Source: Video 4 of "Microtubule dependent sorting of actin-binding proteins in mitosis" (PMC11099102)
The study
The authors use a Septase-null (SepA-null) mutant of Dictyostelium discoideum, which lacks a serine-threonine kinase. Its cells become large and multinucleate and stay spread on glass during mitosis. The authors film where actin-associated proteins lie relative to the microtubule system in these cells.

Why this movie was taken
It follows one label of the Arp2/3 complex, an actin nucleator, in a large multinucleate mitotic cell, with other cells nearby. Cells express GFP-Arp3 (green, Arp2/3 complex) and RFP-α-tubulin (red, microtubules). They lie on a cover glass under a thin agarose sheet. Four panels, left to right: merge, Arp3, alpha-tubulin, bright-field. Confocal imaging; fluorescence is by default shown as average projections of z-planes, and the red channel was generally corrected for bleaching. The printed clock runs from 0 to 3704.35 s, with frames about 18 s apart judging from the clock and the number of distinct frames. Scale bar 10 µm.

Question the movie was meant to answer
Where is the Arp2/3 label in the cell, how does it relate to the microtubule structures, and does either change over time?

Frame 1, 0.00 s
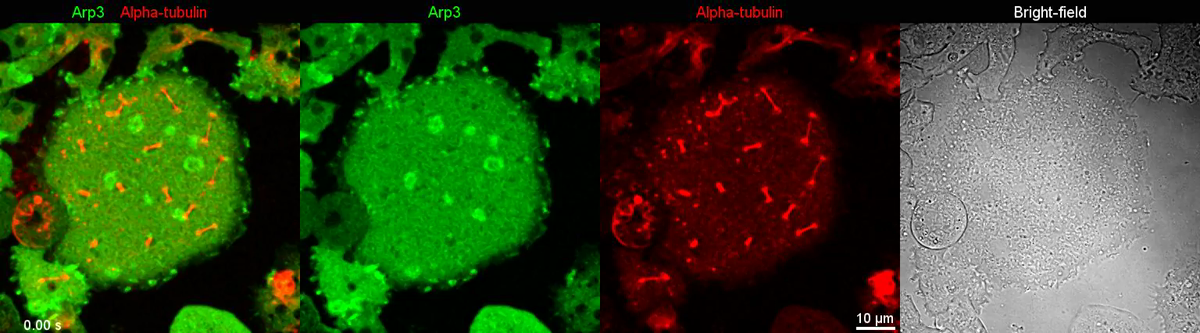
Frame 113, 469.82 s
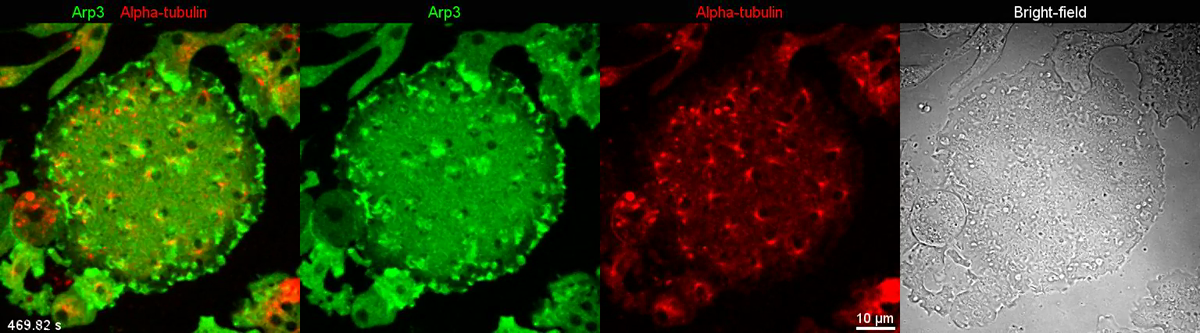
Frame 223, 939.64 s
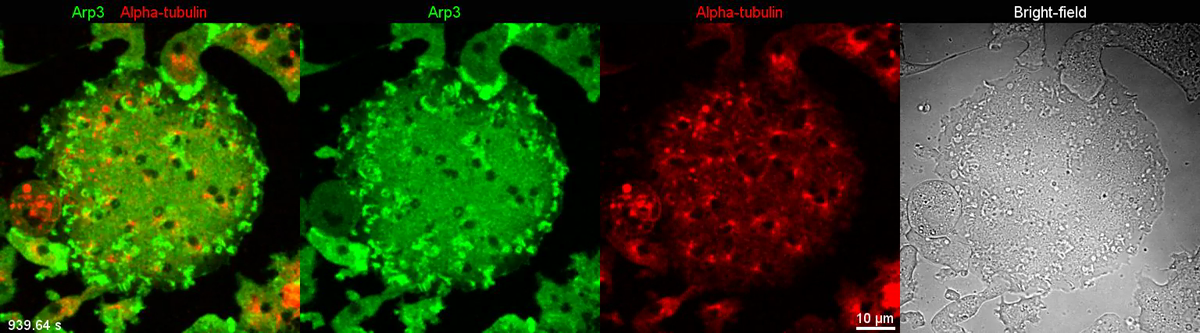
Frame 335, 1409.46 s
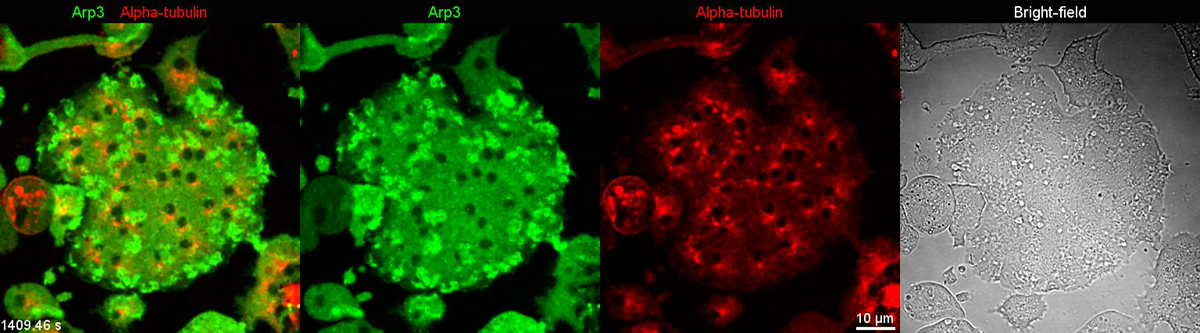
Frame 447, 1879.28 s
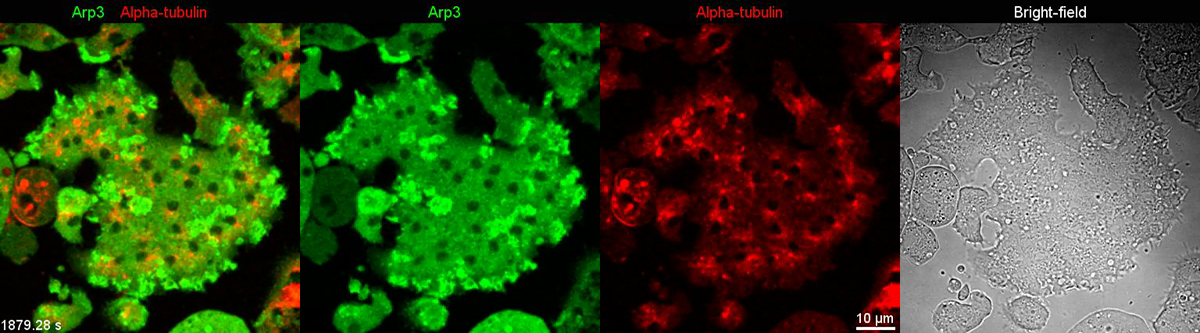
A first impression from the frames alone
Arp2/3 patches mark late-anaphase poles and young asters, then disappear while the asters remain. Seen: Arp3 patches appear at the poles of elongating spindles, brighten on asters around 145-270 s, and are no longer enriched there by about 800 s, although tubulin foci persist to the end. Inference: a microtubule aster alone does not hold Arp2/3, so either the cortex or the aster has a limited competent period between late anaphase and mitotic exit. A cell-cycle-regulated activator at the centrosome or cortex could set this period.

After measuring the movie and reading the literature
Arp2/3 sits at asters only briefly
In one giant dividing amoeba an actin-nucleating complex gathers around the microtubule centres for only about ten minutes of late division and then collects elsewhere while the centres remain, as the source paper already reports.

What could not be tested comes first. No other movie carries Arp3, so this is one cell; the need for microtubules, a cell-cycle activator, and cortex against centrosome are untested.

In this giant amoeba Arp2/3 is always clustered somewhere, and the question is when the clusters belong to asters. At first they avoid the spindles: 6% of bright Arp3 area is near a tubulin focus, chance being 19%; at 217 s it is 45% against 17%. All 11 of 11 tracked spindles have enriched poles during 145-271 s. Between 145 and 400 s Arp3 at foci is about 0.20 above shifted positions, falling to 0.03 by 760-880 s. With asters found by their nuclei, the excess falls from 0.14 to 0.05 by 760-880 s and is gone after 1500 s, while tubulin contrast stays level from 400 s. Patches planted in late frames are recovered, and early tubulin bars lack Arp3, so blindness and bleed-through fail as explanations. The end is not sharp: a small residue lasts to about 1200 s, and late-group asters still read 0.11-0.13 at 880-1070 s.

So the observation holds with a correction. Patches do not vanish; interior bright area rises from 6% to 15-17%. What ends is their tie to asters. That a tubulin focus alone does not hold Arp2/3 follows. A limited competent period is an inference, and passive redistribution remains possible. Formin B also leaves asters in 2 of 3 companion movies.

The source paper says this already: clusters independent of microtubules, then briefly around centrosomes, then independent again (Figure 7). Its text gives 199-343 s and its video legend 18-1012 s; the measured interval is about 100-760 s. A related transient centrosomal actin cloud is known in human cells (PMC6545563).

A weak lead remains. Spindles here are staggered, and poles gain Arp3 in roughly the order of elongation: rank correlation 0.91 in 11 spindles, 0.83 in the 9 uncensored; displaced tracks do not match this. Against it, stricter thresholds give 0.55 and 0.48 in those 9, alignment hardly narrows the onset spread, a mid-spindle control correlates at the lowest threshold, and at 90 s the count is 4 of 5 long against 1 of 6 short. A wave across the cell is not excluded, and local timing of the loss is unresolved. The finding is ordinary for this paper.

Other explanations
1. Red-to-green bleed-through: excluded; brightest tubulin bars at 0-40 s have negative Arp3 excess. 
2. Chance overlap with wandering Arp3 clusters: excluded by shifted foci at about 100-760 s. 
3. Late asters missed, or nuclear shadow lowering values: not the main cause; nuclear pixels excluded, red contrast stable, planted patches recovered. Some late foci in checks may be vesicles. 
4. Redistribution: clusters move to the border and into interphase-type clusters and the asters lose them passively. Not excluded, about 35% as a contributor; bright area rises as the association falls. 
5. Whole-cell clock or a wave crossing the cell, instead of spindle-by-spindle timing: not excluded. Elongation time correlates with x (rho -0.86); partial correlation of onset with elongation at fixed x is 0.79, with x at fixed elongation 0.17, from 11 spindles. Whether the loss is spindle-local is unresolved: early, middle and late groups read 0.04, 0.25, 0.20 at 400-520 s with SEM 0.04-0.11. 
6. GFP-Arp3 kept out of the dividing nucleus: explains the early negative values and part of the rise, not values of +0.2 to +0.3, and the point beyond the pole gives the same order at low thresholds. 
7. Change of focus or thickness: cannot be checked in a projection; local normalisation makes a focus-specific enrichment unlikely.

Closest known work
PMC11099102 (opened): nearest; the same movie and the same finding. Left over: a measured time course, and the weak lead on per-spindle onset. 
PMC6545563 (opened, passages): transient Arp2/3- and WASH-dependent actin around centrosomes as human cells enter anaphase and exit mitosis, also on forced exit by Cdk1 inhibition. Same: transient, Arp2/3, mitotic exit. Differs: cytoplasmic actin at centrosomes, F-actin measured, not multinucleate. 
PMC9016623 (opened, passages): SepA-null multinucleate cells; actin patches emanate from aster regions, cortexillin depleted there in late anaphase; one six-nucleus cell described as synchronous. 
PMC7349700 (opened, passages): nuclei divide synchronously in multinucleate Dictyostelium cells, so the staggered spindles here differ. 
Not opened: MiDAS papers (Itoh and Yumura; King et al.), known here only through the source Discussion; PMC8065111, abstract only, astral microtubules inhibit polar actin.

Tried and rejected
A check gave no output and was rerun. The first focus analysis had a falling number of foci (36 to about 10) and some vesicles and neighbour-cell foci; replaced by 20 fixed foci with the neighbour cut out and by nucleus-anchored asters. Alignment of onset to elongation: SD 40 to 37 s (n=9), 36 to 25 s only when spindle L4 is dropped. Higher thresholds weaken the per-spindle correlation to 0.48-0.55 (n=9). Mid-spindle control: at threshold 0.05 it too gives 0.86 (n=9), probably because the nuclear deficit fades with elongation, which warns against low thresholds; at 0.1 it gives 0.23. Spindle-local loss: no clear result. Tracks were seeded by hand, not blind to the green channel. My earlier wording that long spindles have Arp3 and short ones do not was too strong and is replaced by counts.

